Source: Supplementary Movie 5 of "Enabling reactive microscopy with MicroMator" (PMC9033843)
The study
The authors present software that analyses microscope images during an experiment and uses the results to decide what the microscope does next. One test case is steering production of a protein in budding yeast with light.

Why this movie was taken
It is the single-cell closed-loop experiment. Yeast (S. cerevisiae, strain IB44) carry the light-responsive transcription factor EL222, which drives the red fluorescent protein mScarletI. They grow as a monolayer in a microfluidic plate at 30 °C. Cells are segmented and tracked live; a stochastic model and each cell's own fluorescence decide whether that cell receives a 1 s light pulse (435 nm, aimed at its centre by a micromirror device) in each 6 min interval. Single panel: bright field in grey, mScarletI in red. Bright field was taken every 3 min, fluorescence every 6 min. The topmost 10% of the field is not illuminated for fluorescence, so lack of red there is not informative. No clock or scale bar is visible in the frames supplied; the light pattern and target level are not marked in them.

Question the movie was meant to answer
How does mScarletI fluorescence vary over time and between cells when light is chosen separately for each cell?

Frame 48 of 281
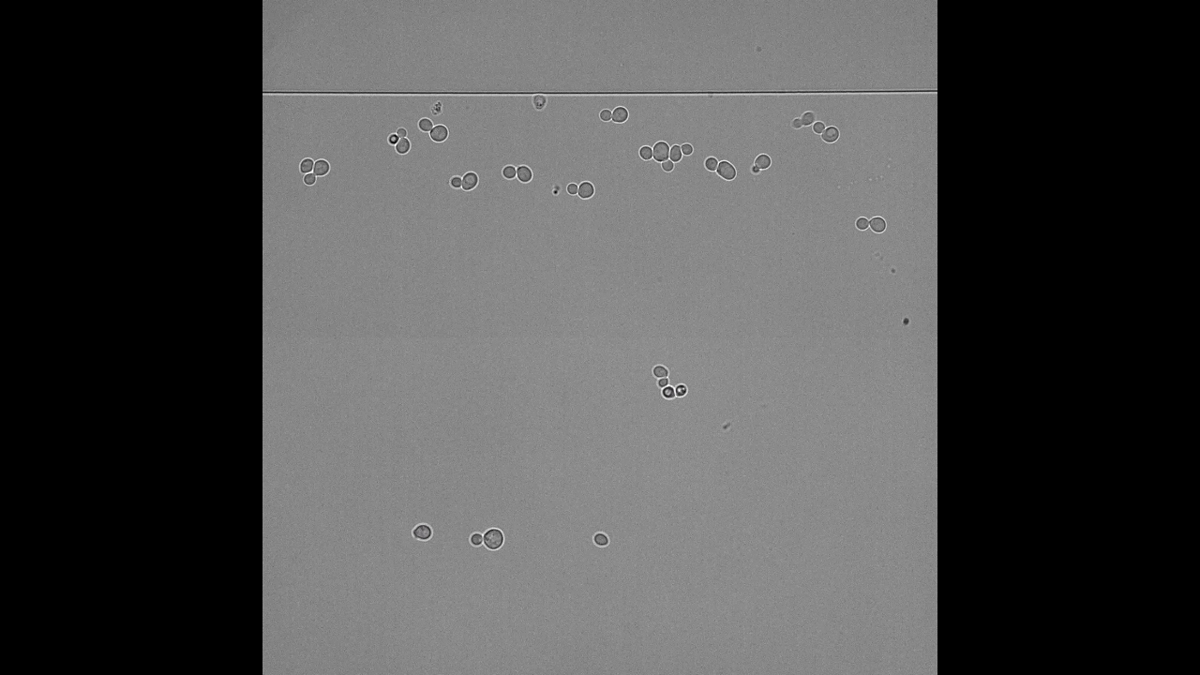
Each budding yeast cell here carries its own light switch. From other work, blue light makes EL222's flavin bond to a cysteine, which frees its DNA-binding domain. EL222 then dimerises, binds its target promoter and recruits transcription, and reverts within about a minute or less in the dark. A 1 s pulse should therefore give a brief burst of mScarletI mRNA, and fluorescence follows later because the protein must be translated and its chromophore matured. mScarletI is probably stable, so cells would lose it mainly by dilution as they grow and bud. Induction can be quick to command, but lowering the level is limited by growth. The experiment asks how far cell-specific pulses can steer this slow, noisy output.

At this point the founders are sparse, and most are mother-bud pairs or clusters of three to five, so the population is probably proliferating. Much of the chamber is still empty, leaving room for a monolayer to spread. No cell shows detectable mScarletI, including those well inside the fluorescence-illuminated area, which fits a promoter with little dark activity or cells not yet induced, though weak expression could fall below the display threshold. A few dark, refractile or granular cells may be dying or out of focus.

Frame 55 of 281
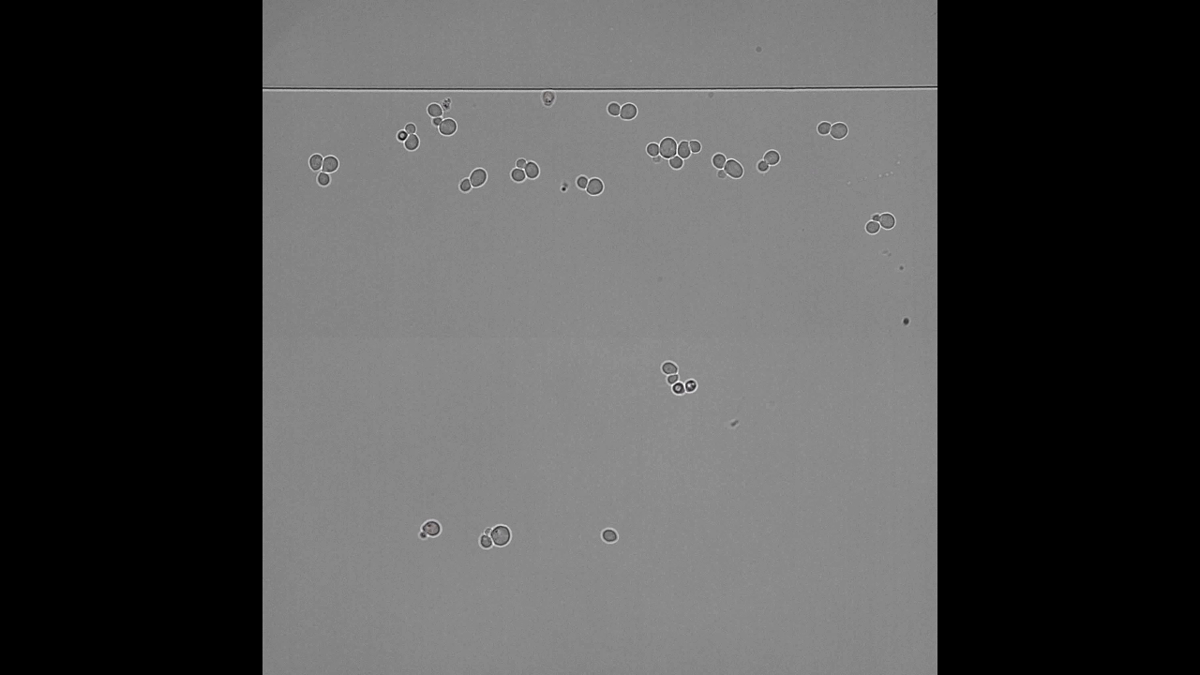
The yeast are dividing out of step, and many mothers are starting another cell cycle. At least five groups gain a small bud, each next to the junction between a larger cell and its previous daughter. That placement fits axial budding: in haploids, landmark proteins left at the old division site direct Rsr1 and then Cdc42 to polarise growth nearby. Several pairs pivot before the new bud appears, probably as the septum is digested and the two cells become loosely hinged. The daughters mostly remain unbudded, as expected if smaller cells need a longer G1 to reach Start.

The granular cells have different fates. The leftmost of the lower cells grows a bud, so it is alive, which weakens my earlier suggestion that such cells were dying. The granular cell pressed against the channel edge does not change and may still be dead or dying. The bright-rimmed, refractile cells barely change either. Two out-of-focus cells beside a pair vanish within one frame, more likely carried away than lysed.

No clear mScarletI induction appears; a faint trace in both granular cells, one growing and one not, could be autofluorescence. New buds add volume that will dilute later reporter.

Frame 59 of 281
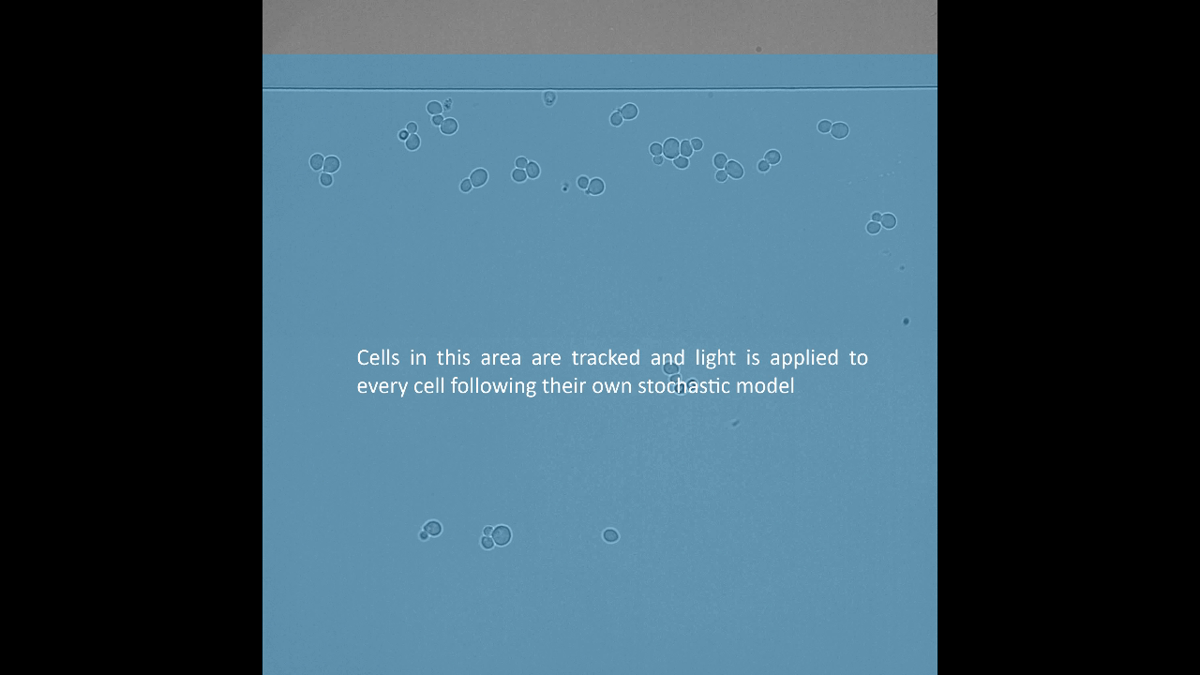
The yeast are putting their growth mainly into buds: the small buds from the last note enlarge while their mothers barely change size. From other work, Cdc42 orients actin cables that carry secretory vesicles to the bud, so new wall and membrane are added there. Another mother now appears to start a tiny bud beside its daughter. A second pair first swings on its hinge, then shows a possible bud at the junction, which fits septum digestion before axial budding. The lone cell remains unbudded.

The tint and caption mark where cells are tracked and given light; they are not the pulse itself, and they prevent any reading of mScarletI now. Before that, no clear induction was visible.

Small buds complicate single-cell control. Until cytokinesis, a bud shares cytoplasm with its mother, and its nucleus normally stays in the mother until anaphase. Neighbouring outlines could therefore receive separate decisions while sharing reporter and, probably, one responding nucleus.

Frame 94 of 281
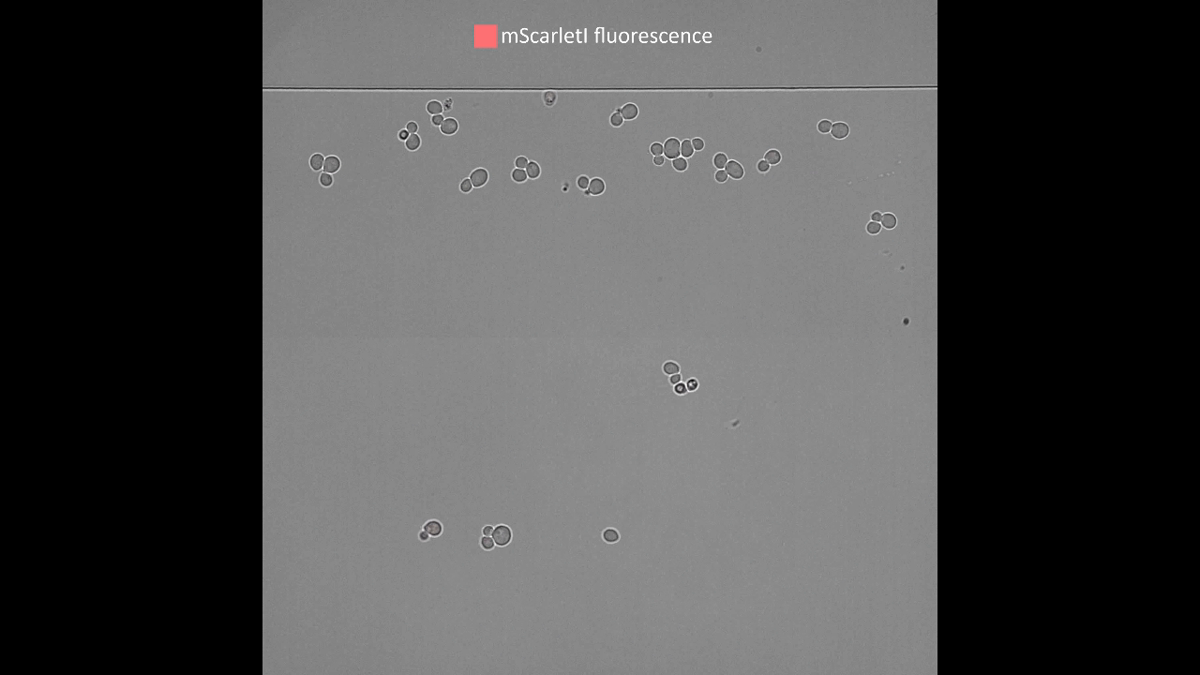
The yeast show no measurable growth here: every bud, hinge angle and cell position matches the previous note, and even loose particles stay put. If these frames were successive 3 min images, they would span about 105 min, roughly a budding cycle at 30 °C, so the small buds should have enlarged and many separated. Cells that were out of step would not all stall at once, so this is almost certainly a still held for the captions, not growth arrest or light toxicity, and frame numbers cannot be used to time growth across it.

With the tint gone, mScarletI can be read again, and nearly every cell lacks detectable reporter. This is effectively the starting state, with EL222 output low or still below display threshold. The granular budded cell keeps its faint signal, which could be autofluorescence or slight expression. The still cannot show whether any pulse has yet driven transcription.

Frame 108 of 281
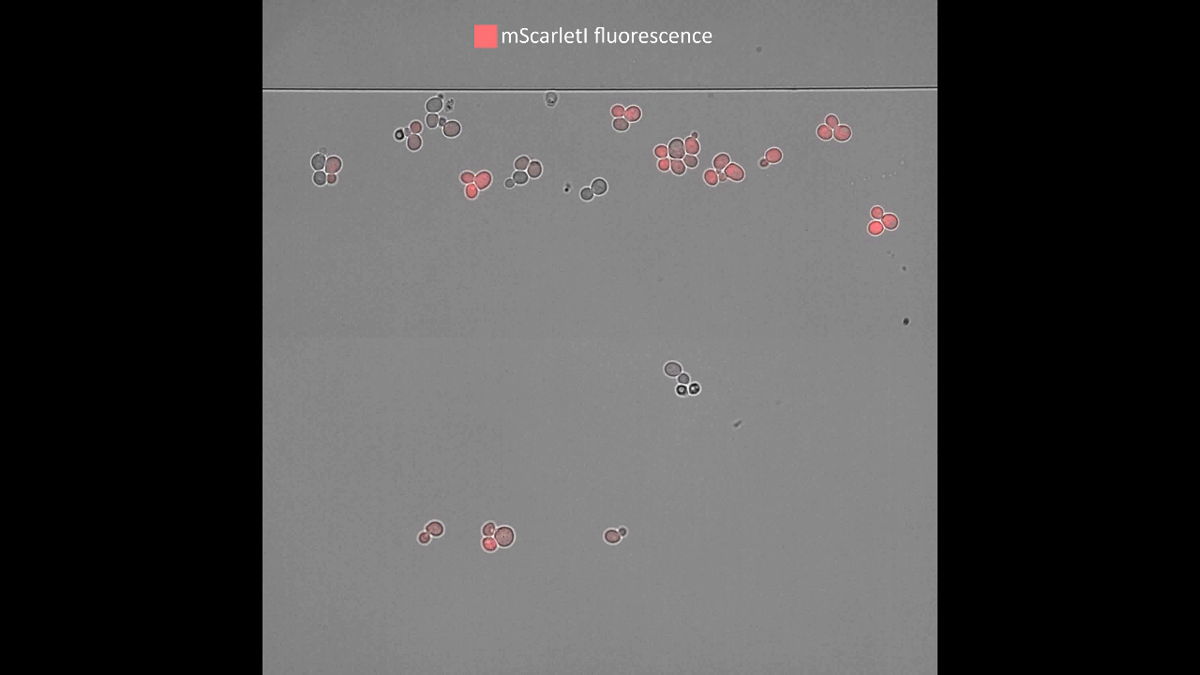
EL222-driven expression is now visible: the first mScarletI appears within about 10 min of the still ending and then climbs steadily, as expected when protein accumulates from repeated transcription bursts and matures with a delay. In yeast mScarlet-I takes about half an hour to half-mature (PMC8938947), so the earliest cells were probably lit before or during the stretch leading into the still. Growth has resumed too: the lone lower cell has passed Start and budded, and the far-right pair's junction bud has grown large. This spans about 42 min.

Cells differ strongly, and about four in ten remain nearly dark. Several small daughters are brighter than their mothers, while the largest cell in the crowded cluster stays dim among induced neighbours. Different light histories could explain this, but so could noisy transcription, or mothers exporting reporter into buds. The far-right bud's brightness resembles its attached neighbours', consistent with cytoplasmic sharing before cytokinesis. The refractile cells show no signal. The budded granular cell's signal rises several-fold along with other cells', so it is expressing; the unchanging granular cell at the channel edge loses its faint trace, so that was probably autofluorescence.

At least two clusters lose a daughter-sized cell and then show a small bud, suggesting that separated daughters were carried away, so some tracked cells leave the experiment.

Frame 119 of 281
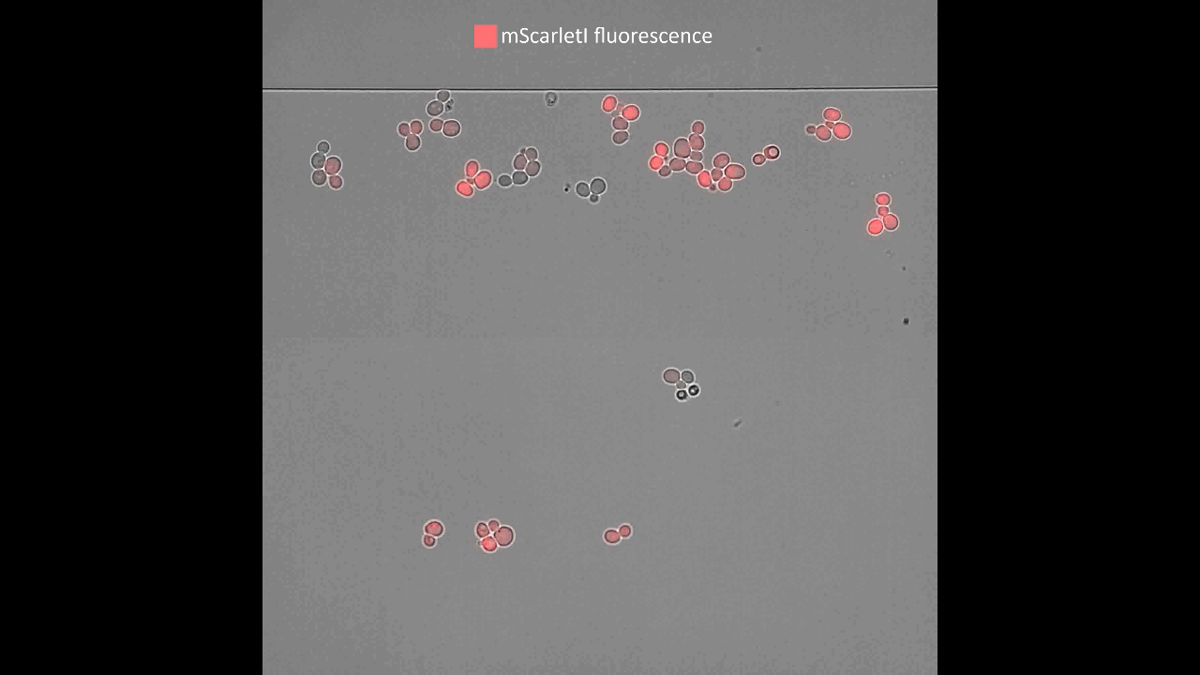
The induced yeast are making mScarletI faster than growth dilutes it: over about 33 min the signal keeps climbing in the brightest cells, even as many feed new buds. Cell-to-cell differences widen. The central pair stays nearly dark yet starts a bud at its junction, so its low reporter is not simply poor growth; few pulses or weak transcription would fit. In the cluster nearest the channel edge, two bright cells touch two dim ones, showing that close contact does not equalise expression. The crowded cluster's large cell is no longer an exception, having gained faint signal.

mScarletI may also hint at parentage. A growing bud between a bright and a dimmer cell stays dim, probably because the dimmer cell is its mother, though thin buds also give less signal.

One refractile cell disappears within a frame, probably washed away. The mother and bud just beyond the crowded cluster abruptly turn dark-rimmed together, within one frame, while keeping their mScarletI. Their neighbours stay sharp, so the pair being lifted out of focus is likelier than two simultaneous deaths, but one frame cannot decide.

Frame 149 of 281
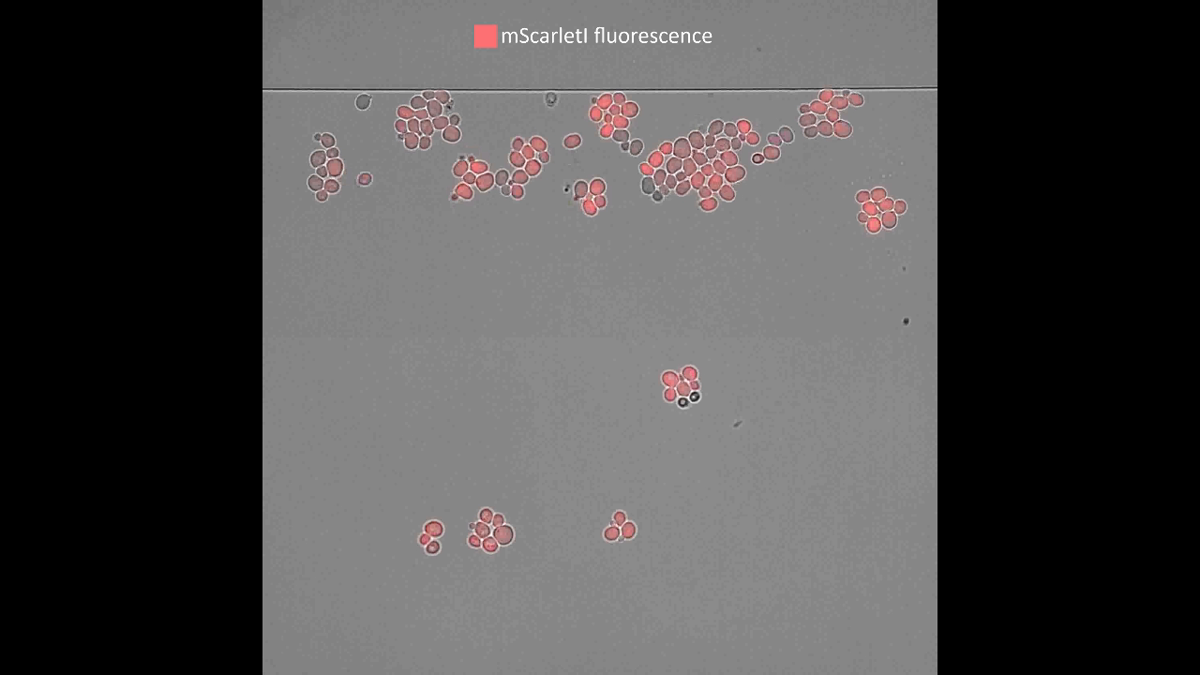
The yeast population now converges from both ends: after about 30 min more climbing, the brightest cells lose mScarletI concentration while most dim ones gain it, so the population average hardly moves. Over about 90 min, roughly one budding cycle, many clusters about double. The far-right cluster and the bright pair at the main colony's edge fade as they bud. This gradual fall fits less light plus dilution of a stable protein, though no pulses are shown.

The nearly dark central pair starts expressing about a third of the way through, first in one cell and its bud, and climbs quickly to among the brightest; its partner lags. So that lineage can respond, and sparse light, missed aiming or slow, noisy transcription could explain its delay.

An unlabelled cell joins the main colony and buds without switching on, despite induced neighbours; it may be untracked or a poor responder. Other cells drift in too, so not all growth is division.

Of the dark-rimmed mother and bud, the mother regains a normal outline about halfway through, supporting a focus shift for her. Her daughter stays dark-rimmed and does not visibly grow, so tilting or death remains possible for that cell.

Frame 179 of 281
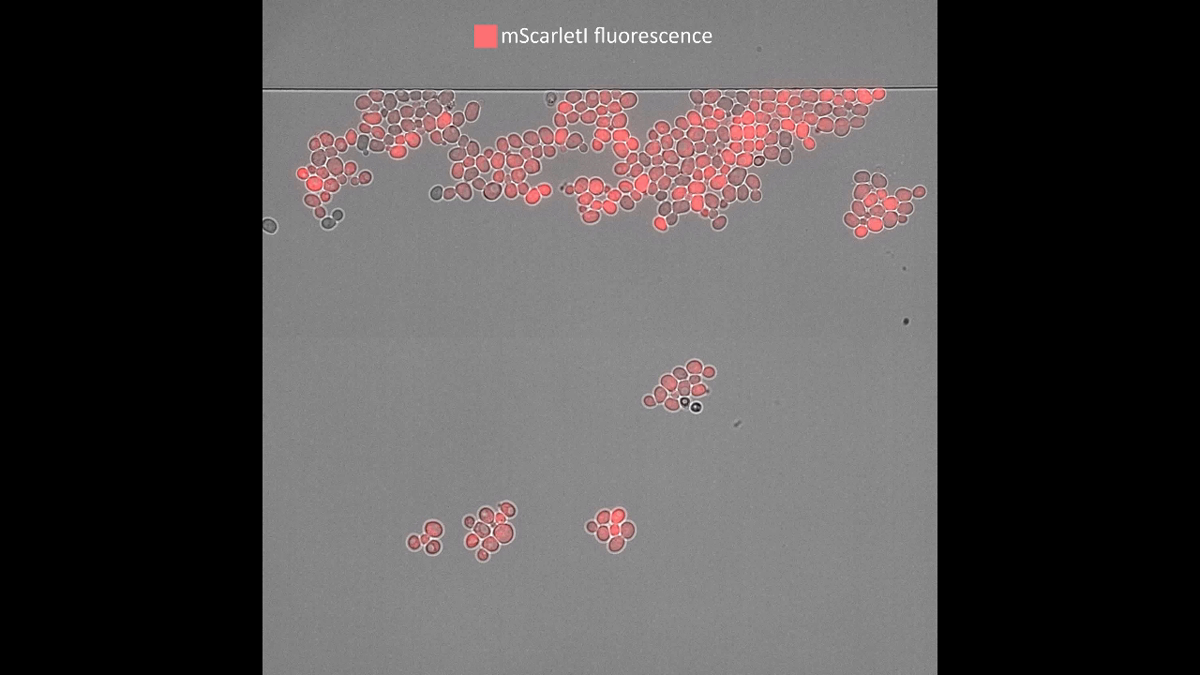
The yeast now pass from a standing balance into a second wave of EL222-driven expression. For roughly the first 60 min the population average stays flat: bright groups such as the far-right cluster and the one at the channel edge fade as they bud, while dimmer groups toward the left still gain. mScarletI then climbs in scattered cells, fastest in the last 30 min. The fading far-right cluster rebounds at about the same time without touching the colony, so a shared change in light commands is likelier than a local cue. The controller may be answering levels below target, though neither is shown.

The response is selective: the lowest left clusters stay dim while two cells in their neighbour brighten. In the colony, bright cells form blocks, perhaps sisters inheriting reporter or light spilling between crowded neighbours; glow around them also inflates dim neighbours.

Division and drift fuse several clusters. Several dark newcomers arrive at the left, and some bud without switching on, which fits little dark activity. The earlier dark joiner probably did switch on, since its edge soon holds only weakly expressing cells, arguing against a poor responder.

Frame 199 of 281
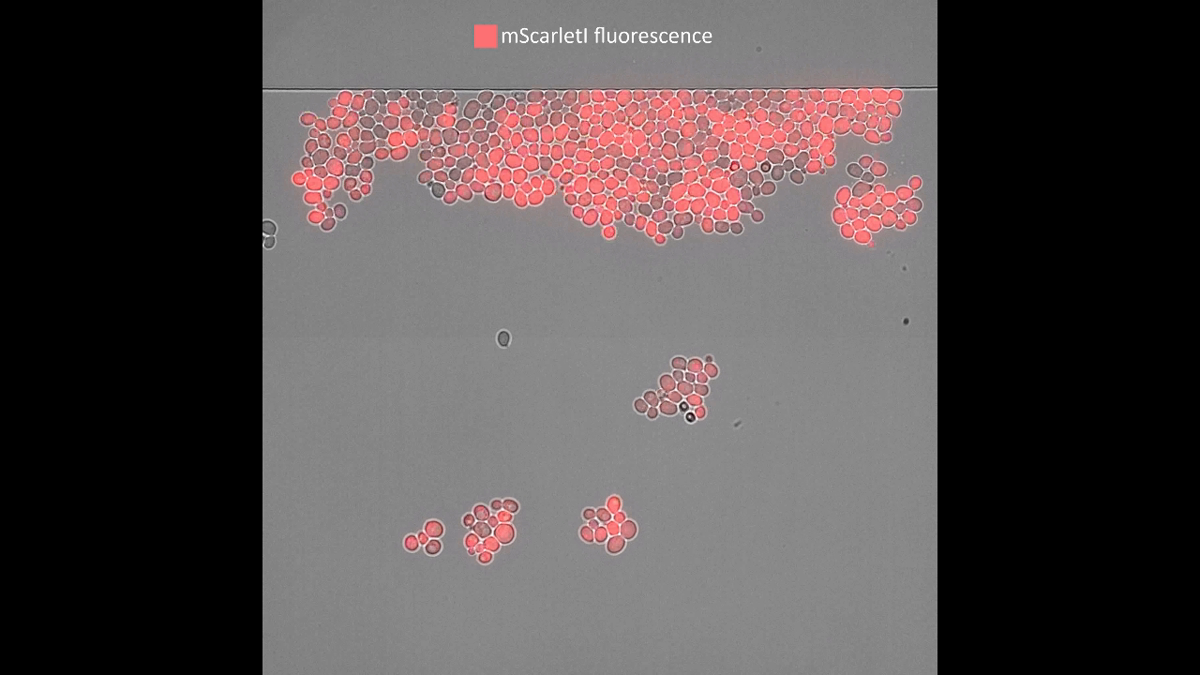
The second wave of EL222-driven expression now outpaces growth through most of the main colony. Over about 60 min many cells brighten, including some that were dim, even as budding continues. That argues for sustained promoter activity rather than inherited reporter, which growth would only dilute. The far-right cluster brightens too, but its upper cells stay dim.

The small isolated clusters gain much less, and the one beside the refractile cells stays mostly weak. Crowded cells may receive stray light aimed at neighbours, adding unplanned induction, though the commands could simply differ. Their shared glow exaggerates the contrast, yet dim cells persist among bright ones, so it cannot explain everything.

Budding and pushing, perhaps with arriving cells, close the colony's central gap, packing cells into a nearly continuous sheet. A newly arrived lone cell stays dark and unbudded for about 40 min, while the dark cell at the far-left edge gains a bud without detectable mScarletI. Both again suggest little dark activity.

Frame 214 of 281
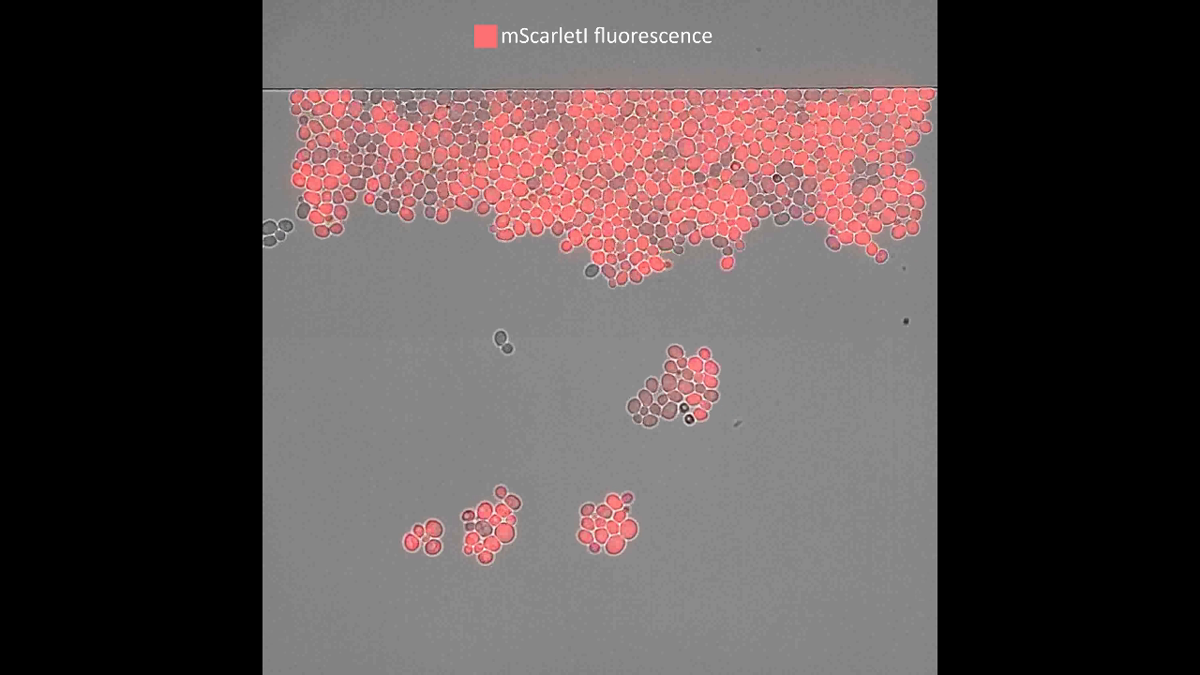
The second EL222-driven wave now reaches the smaller clusters while the main colony keeps growing. Over about 45 min the lower middle cluster brightens almost throughout, which weakens my suggestion that crowding and stray light explained the difference. Beside the refractile cells, one cluster splits: its colony-facing right half gains mScarletI while its left half fades as it buds. Induction and dilution thus run side by side among touching cells, probably reflecting different light histories, perhaps by lineage.

Budding pushes the colony outward, and within about 25 min it meets the far-right cluster. Their dim cells become enclosed by bright neighbours yet stay dim, so contact and stray light are not enough to induce them. Many bright cells now look equally saturated, hiding whether they have plateaued.

The dark lone cell has passed Start and budded without visible reporter. Dark cells also arrive at the colony's lower edge, where pulses may not have reached them.

